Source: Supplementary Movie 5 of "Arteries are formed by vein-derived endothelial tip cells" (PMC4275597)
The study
The authors amputate fins of adult zebrafish and film the regrowing blood vessels in living, anaesthetised fish, to learn how endothelial cells move as a vessel plexus forms and remodels, and whether the chemokine receptor Cxcr4a matters.

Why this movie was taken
It shows a regenerating fin ray of a homozygous cxcr4a um20 mutant, for comparison with a similar wild-type movie. Filming starts at 9 days post amputation; confocal stacks every 15 min for about 24 h; clock printed as h:min:s. Green: nuclei of all endothelial cells (fli1a:nEGFP). Red: arterial endothelial cells (-0.8flt1:RFP). Four panels show the same field: no labelling, circles on tracked cells, dots, dots with tracks. Pink dots: cells from arteries; white: from lateral veins; blue: from the medial vein. Labels along the bottom of each panel read vein, artery, vein, artery, vein. No scale bar in the frames.

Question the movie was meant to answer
How do endothelial cells from the arteries, lateral veins and medial vein move over a day in a regenerating fin of a cxcr4a mutant?

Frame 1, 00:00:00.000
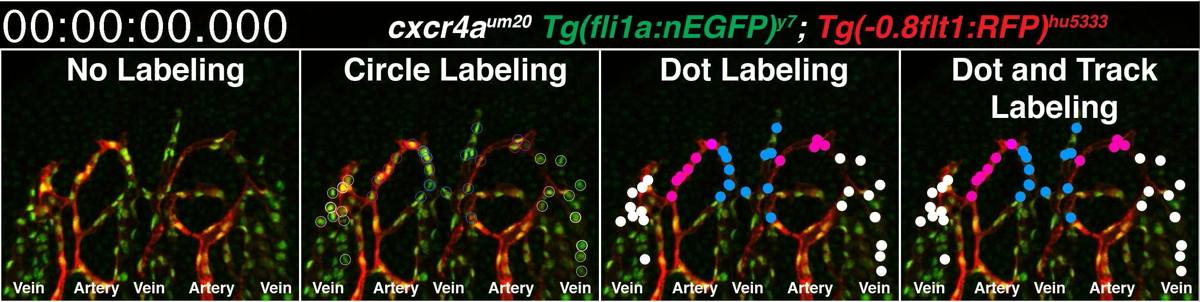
The fin ray is rebuilding its blood supply nine days after amputation. Two arteries and three veins run outward and join in a plexus at the growing front, where new tissue needs perfusion. Endothelial cells in such a plexus both migrate and carry flow, so vessels can extend, fuse or be pruned while blood circulates. Cxcr4a is a receptor for the chemokine Cxcl12, and in other vascular beds it helps sprouting cells find and join arteries. This fish lacks normal Cxcr4a function, so the movie tests where cells of each origin go without that cue.

A plexus has still formed in the mutant: flt1:RFP-positive arterial trunks lead into looped vessels joined by cross-links. On one loop, artery-assigned nuclei line one limb and medial-vein nuclei the other, meeting near the apex. Other medial-vein cells occupy a slender sprout projecting past the loops into avascular tissue, probably as leading cells. Lateral-vein cells sit along the outer edges. Some vein-assigned cells lie in RFP-positive segments, so the reporter alone does not reveal origin; probably some vein-derived cells have already switched on the enhancer. No tracks exist yet, so the direction of migration remains open.

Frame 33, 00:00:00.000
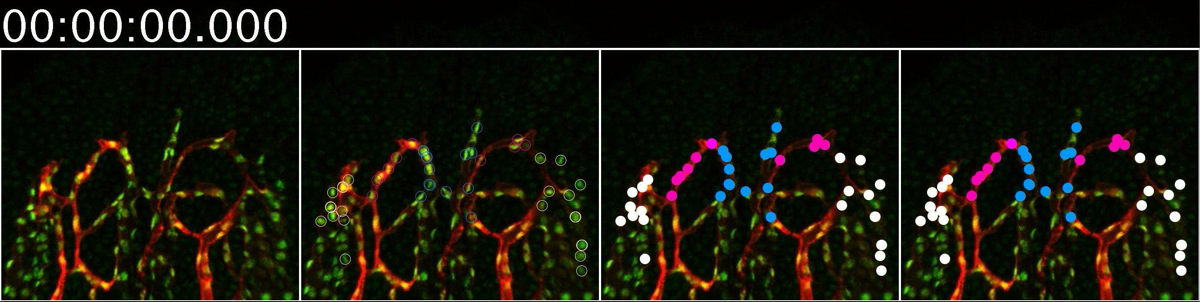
No biological time has passed: the clock still reads zero and every endothelial nucleus and vessel segment is where it was, so this is still the starting arrangement and says nothing yet about migration.

The medial-vein sprout does extend a little further than its tracked cells suggest. A fainter fli1a:nEGFP-positive nucleus lies ahead of the foremost marked cell, so my earlier description of the marked cells as leading needs correcting: an untracked cell probably holds the tip and the marked ones follow as stalk. The sprout's outer part shows little flt1:RFP, consistent with a venous origin. Short RFP-positive spurs also project from the crests of both loops, where artery-assigned nuclei sit nearby. They could be new sprouts or remnants of retracting ones, and only later time points can separate these.

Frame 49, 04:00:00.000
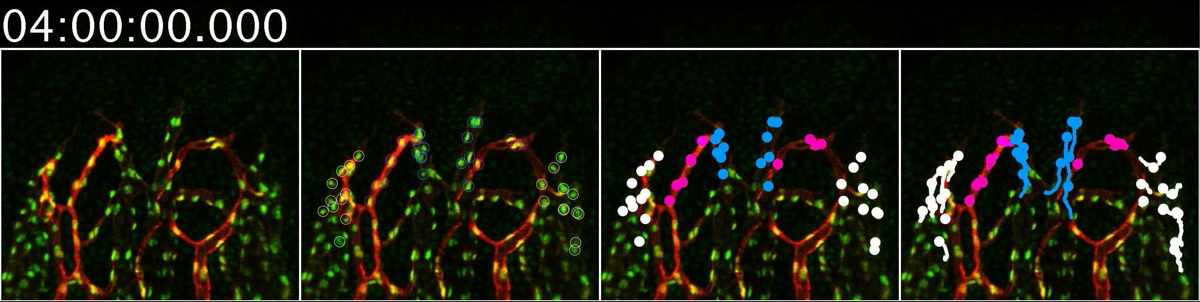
The vein-derived endothelial cells are migrating toward the growing front while the arterial cells keep their places in the vessel wall. Over four hours, most lateral-vein cells on both sides trace distal paths, as do medial-vein cells, including one that leaves a cross-link and turns up into the medial sprout. The arterial branch points drift slightly the other way, by less than a nucleus length, and most artery-assigned nuclei drift with them, so whole-field drift cannot produce the venous advance.

The medial sprout is filling more than elongating. Its foremost tracked cell hardly advances, and cells behind close the gap until two sit together at the front. The untracked nucleus I placed ahead is no longer distinct there, so its tip role is uncertain.

On the loop shared by artery and medial vein, vein cells bunch near the apex and their tracked number rises from five to six. A companion recording of the same ray marks these cells as dividing, so division probably feeds the bunch as well as arrival. The arterial-side spur shrinks, while its neighbour extends a thin RFP-positive process after about two hours and a vein cell reaches its base. That looks like new sprouting. Distal migration therefore persists without normal Cxcr4a; whether its speed or destination is altered needs the wild-type comparison.

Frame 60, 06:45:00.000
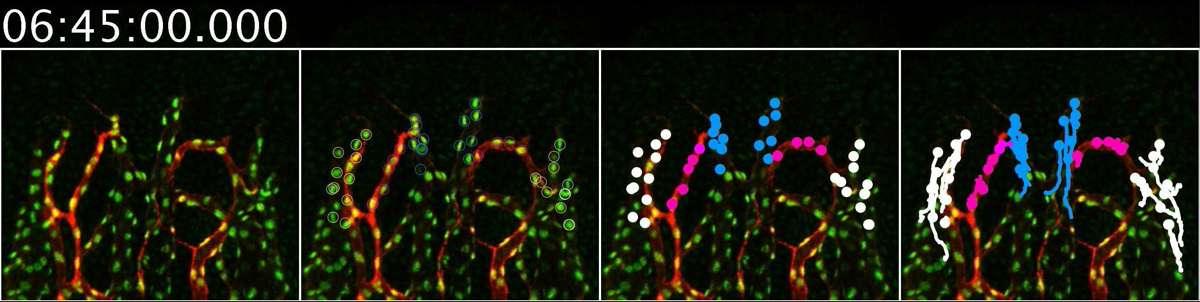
The vein-derived cells keep moving distally, and the medial sprout has switched from filling to elongating. One of the two cells that had paired at its front moves ahead, and the others space out behind it along both sides of the faintly outlined sprout, as expected of a widening tube rather than a single-file cord.

On the loop shared with the artery, the foremost medial-vein cell passes the apex into the base of the RFP-positive process, which persists. This supports real sprouting, probably supplied by venous cells although it springs from an arterial-looking vessel.

Lateral-vein cells extend the outer vessels, and the RFP-positive outer limb of the arterial loop lengthens beside them. Several lateral-vein-assigned cells lie on that limb, but they already overlay it at the start, and a companion recording assigns two of them to the artery, so they do not show venous entry into arterial wall.

The plexus is also being pruned. The cross-link from the shared loop's trunk to the medial vein thins and seems to lose its venous end, and the inner branch of the other artery narrows to a thread.

Arterial cells on the shared loop shift slightly proximally, but so does their branch point, suggesting tissue drift. On the other loop they become more evenly spaced along the crest, a local rearrangement rather than advance.

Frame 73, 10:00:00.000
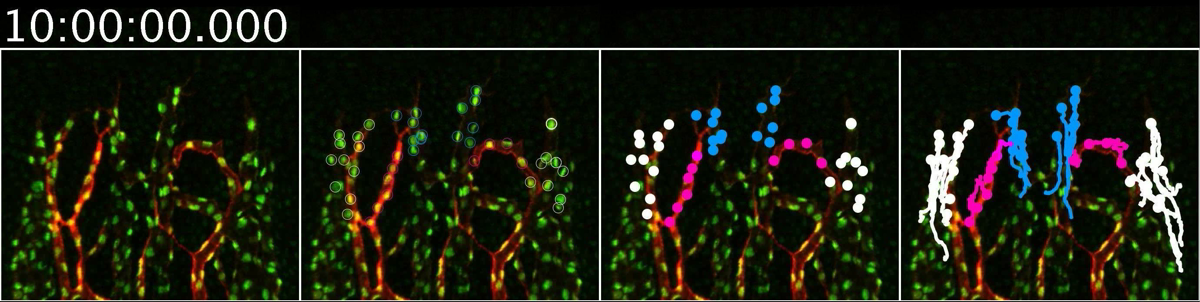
The shared loop is stretching, because its apex stays near the front while the arterial wall below it recedes. The artery-assigned cells move proximally in step with their branch point, most keeping the same distance from it within about half a nucleus, so this is mainly tissue displacement; the rearmost cell reaches the branch point. Medial-vein cells stay clustered at the apex, and the lengthening stretch of limb between the two groups holds no nucleus yet, so venous cells are not visibly replacing arterial ones.

At that apex, the RFP-positive process now forks, and one medial-vein cell moves sideways along it toward the lateral-vein side within the last half hour, its nucleus visible on the side branch. It may be exploring for a connection.

The medial sprout keeps lengthening, more slowly than before, with cells along both sides. Lateral-vein cells still advance at both outer fronts; on the side away from the shared loop, two followers catch up with the leader until their nuclei overlap. Those near the arterial branch point stay put, so venous migration is strongest toward the growing front. Behind it, the stump of the detached cross-link shortens and the inner branch of the other artery remains a thread, so pruning continues.

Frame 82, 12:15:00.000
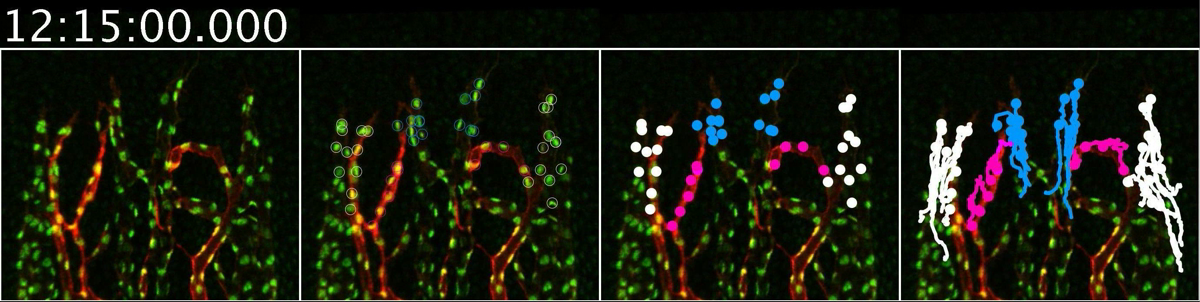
The venous cells remain the mobile population, and one now settles where the new process meets the artery. On the shared loop, the medial-vein cell that stepped sideways moves proximally by 10:45 and then stays on the RFP-positive side branch beside the top of the arterial limb. It may be joining the arterial wall, but it does not travel down it. Among the artery cells only the uppermost shifts clearly, dropping about a nucleus length toward its neighbour; the others keep their distance from the branch point.

The medial sprout still lengthens, but not evenly. Three cells advance together while three others bunch behind, so a gap opens between leaders and followers.

One lateral-vein front surges until about 11:00, then slows. The three nuclei that overlapped at its tip separate again into a leader and two close followers, which is a rearrangement of existing cells rather than division. On the opposite side, a leader stalls while followers gather close behind, so venous advance is intermittent and locally controlled, still without normal Cxcr4a.

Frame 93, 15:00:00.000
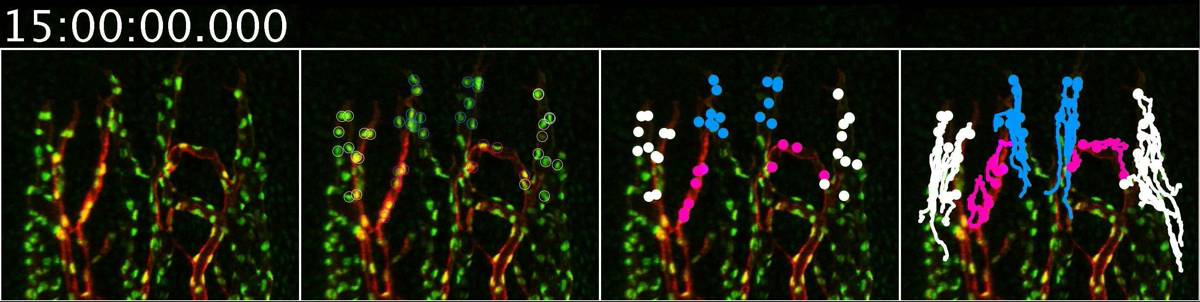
The medial-vein cells have changed which sprout they are extending. On the shared loop, two leave the apex cluster and climb the RFP-positive process, fastest in the last half hour, while the rest stay bunched behind. The process is now becoming a cell-filled sprout, still supplied by venous cells. The medial-vein cell beside the top of the arterial limb holds its place, which favours stable incorporation. The upper artery cells keep their distance from the branch point, while the lower ones crowd together and the rearmost shifts slightly back.

The original medial sprout has stalled at its front. Two cells draw level with the leader and one follower crosses the gap behind, so it is filling again, probably gathering cells before another extension.

Lateral-vein followers advance, especially beside the stationary arterial loop, while the leaders only creep. There, the leading nuclei overlap into one, as they did at 10:00, so the same small group probably still holds the front.

Behind the front, arterial segments are being lost. The thread-like inner branch of the other artery is interrupted, and the trunk below the shared loop's branch point has narrowed, while the other trunk keeps its calibre. Reduced flow there could drive this, but flow is not visible.

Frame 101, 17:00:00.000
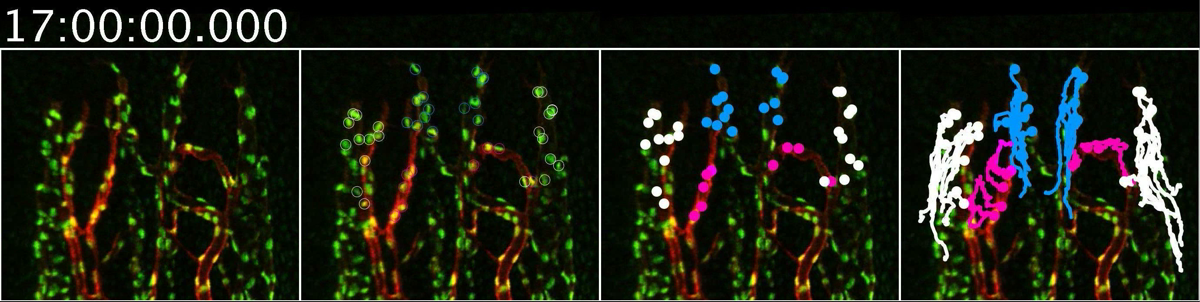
Both medial-vein sprouts now lengthen at the same time, although their cells do not advance together. On the shared loop, the leader climbs steadily and alone while the second cell drops back slightly. Followers leave the apex cluster and draw level with that second cell, so the cluster is feeding the sprout. The original medial sprout ends its stall: its front cells advance, the first follower stays put and those behind catch up.

Lateral-vein-assigned cells on the outer RFP-positive limb beside the arterial loop separate. One of an overlapping pair climbs quickly from about 15:45 to 16:15, while its partner lags. Nearer the branch point, another pair splits, one cell going distally and the other proximally along the RFP-positive wall. A companion recording assigns the lagging cell and the proximal mover to the artery, so the split probably reflects origin as much as vessel segment.

The artery cells barely move once the sideways drift of the whole limb is discounted, and the medial-vein cell beside their limb stays in place.

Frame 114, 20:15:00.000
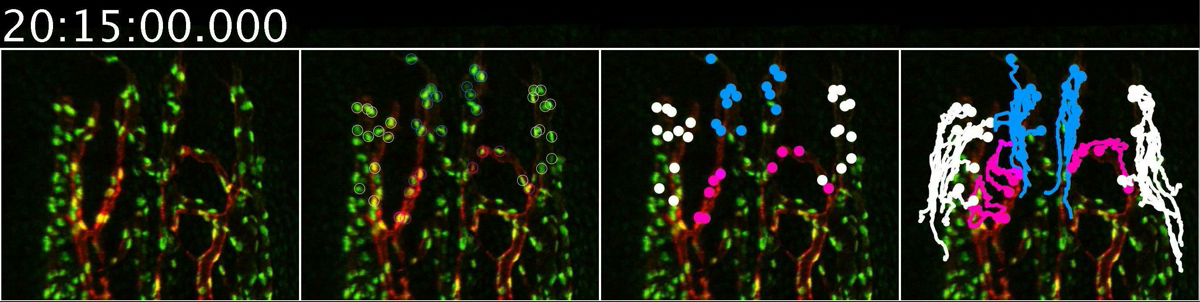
The artery supplying the shared loop is being lost. Its trunk segment just below the branch point thins to a thread and by 20:15 has broken into RFP-positive fragments, while the outer limb's trunk and the other artery stay continuous. Blood probably reroutes through the outer limb, but flow is not visible.

Venous supply to the shared-loop sprout is now selective. Its leader creeps steadily distally and four medial-vein cells close up behind it, while three others, including the one beside the arterial limb, stay at the apex. The old cluster has therefore split, probably into sprouting cells and cells settled in the loop wall.

The original medial sprout has stalled at its front and is filling again as its followers move up; a companion recording marks one of them dividing at about 19:00. Lateral-vein fronts behave similarly: beside the shared loop the outer cells advance, while on the other side the leaders barely move and followers gather behind.

Artery cells have not settled. One slides proximally until about 19:15 and draws level with the rearmost, widening the gap to the upper three. A cell on the opposite RFP-positive limb, tracked here as lateral-vein-derived but as artery-derived in the companion recording, also slips proximally until about 18:30, then holds. A cue acting on arterial cells, possibly flow, could move both.

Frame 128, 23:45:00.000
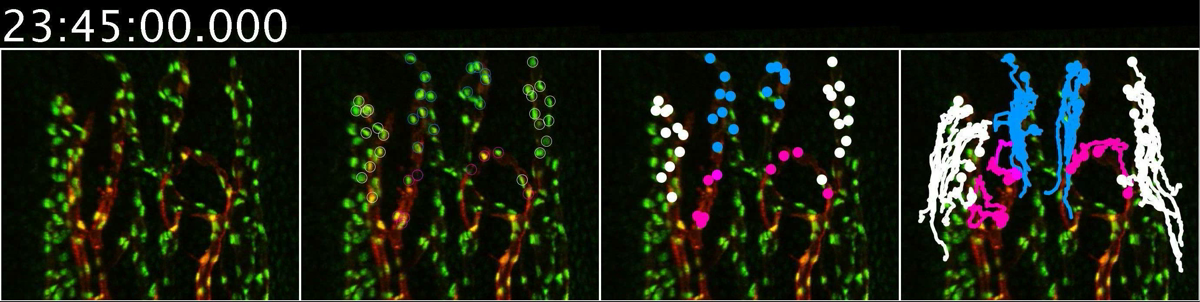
The arterial limb of the shared loop is breaking up while venous cells spread out along the vessels above it. The nEGFP signal of the uppermost artery cell fades between about 21:45 and 23:00, until its marker encloses no nucleus, although neighbouring nuclei stay bright. Another artery track ends at 23:30 as the RFP around it turns ragged and granular. With the trunk below already broken, regression with cell death is the likeliest reading, but death is not reported here and lost tracking or focus could contribute.

One medial-vein cell slips proximally from the apex onto the upper part of this limb. It could be replacing lost arterial cells, but it is the only clear case. In the shared-loop sprout, the leader, now at the edge of view, hardly advances while followers string out into a chain behind it. The original medial sprout also stalls, with a follower drawing level with its leader.

The leading lateral-vein cell on the side away from the shared loop pulls ahead of its neighbours, quickly at first and again in the last half hour, so that earlier stall was gathering before a new extension. On the opposite side, the leaders only creep. Over the day, then, venous cells migrate distally without normal Cxcr4a and mostly stay there.

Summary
The regenerating ray extends its vessels mainly by moving venous endothelial cells toward the growing front, while arterial cells stay behind. At the start, RFP-positive arterial trunks already feed a looped plexus and a slender medial sprout. By 4 h, lateral- and medial-vein cells have migrated distally, while artery-assigned cells keep their places. The later proximal shift of artery cells on the shared loop is mostly shared with their branch point.

Advance is intermittent. The medial sprout fills by 4 h, lengthens from 6:45, stalls by 15 h, lengthens at 17 h and fills again by 20 h. From about 15 h, medial-vein cells also climb an RFP-positive process on the shared loop, and by 23:45 they form a chain. Their tracked number on that loop rises from five to eight, and a companion recording of the same ray marks them as dividing, so proliferation supplies the sprout.

Behind the front, the plexus is pruned. A cross-link detaches by about 6:45 and an inner arterial branch is interrupted by 15 h. The trunk below the shared loop's branch point breaks by 20:15, and the arterial limb above it then becomes ragged and loses at least one nuclear signal. Flow and tip guidance could contribute, but the movie does not separate them.

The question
In this mutant, lateral- and medial-vein cells move predominantly distally and stay there. Artery cells move little relative to their own vessels, apart from a few local slides.

Entry of vein cells into arteries is rare. The clearest case is one medial-vein cell slipping onto the arterial limb after 20:15; another settles beside its top. Several lateral-vein-assigned cells on the RFP-positive outer limb were there from the start, and the companion recording assigns two of them to the artery.

The wild-type movie differs clearly. There, vein cells first advance, then many turn back after about 12 h and line the arteries, and a new RFP-bright distal artery forms. By automated linking, about 19 of 25 tracked vein cells end well proximal to their most distal point, against about 4 of 34 here. This supports a need for Cxcr4a in the backward turn and artery formation, not in distal migration. It compares one ray of each genotype.

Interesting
1. The artery supplying the shared loop narrows by 15 h and breaks by 20:15, before its limb fragments and a nucleus fades. Without vein cells joining it, this artery may lose flow and regress. Confidence: high for the loss of RFP continuity, since the other trunk stays continuous; low for the cause. Test with angiography and a cell-death reporter.

2. Sprouts alternate between leader advance and follower crowding, out of step with each other, and are fed by dividing cells. Local cell supply may limit extension. Confidence: moderate for the pattern, low for the cause. The shared-loop leader reaches the edge of view late on. Test by ablating followers or leaders, or blocking division.

3. A few cells on RFP-positive walls move proximally while venous neighbours go distally, and the companion recording calls two of them arterial. In zebrafish embryos, flow can make endothelial cells migrate upstream and let venous cells displace arterial ones [PMC6294260]; whether flow acts here is unknown. Confidence: low. Test by imaging blood cells and endothelial polarity together, then slowing flow.

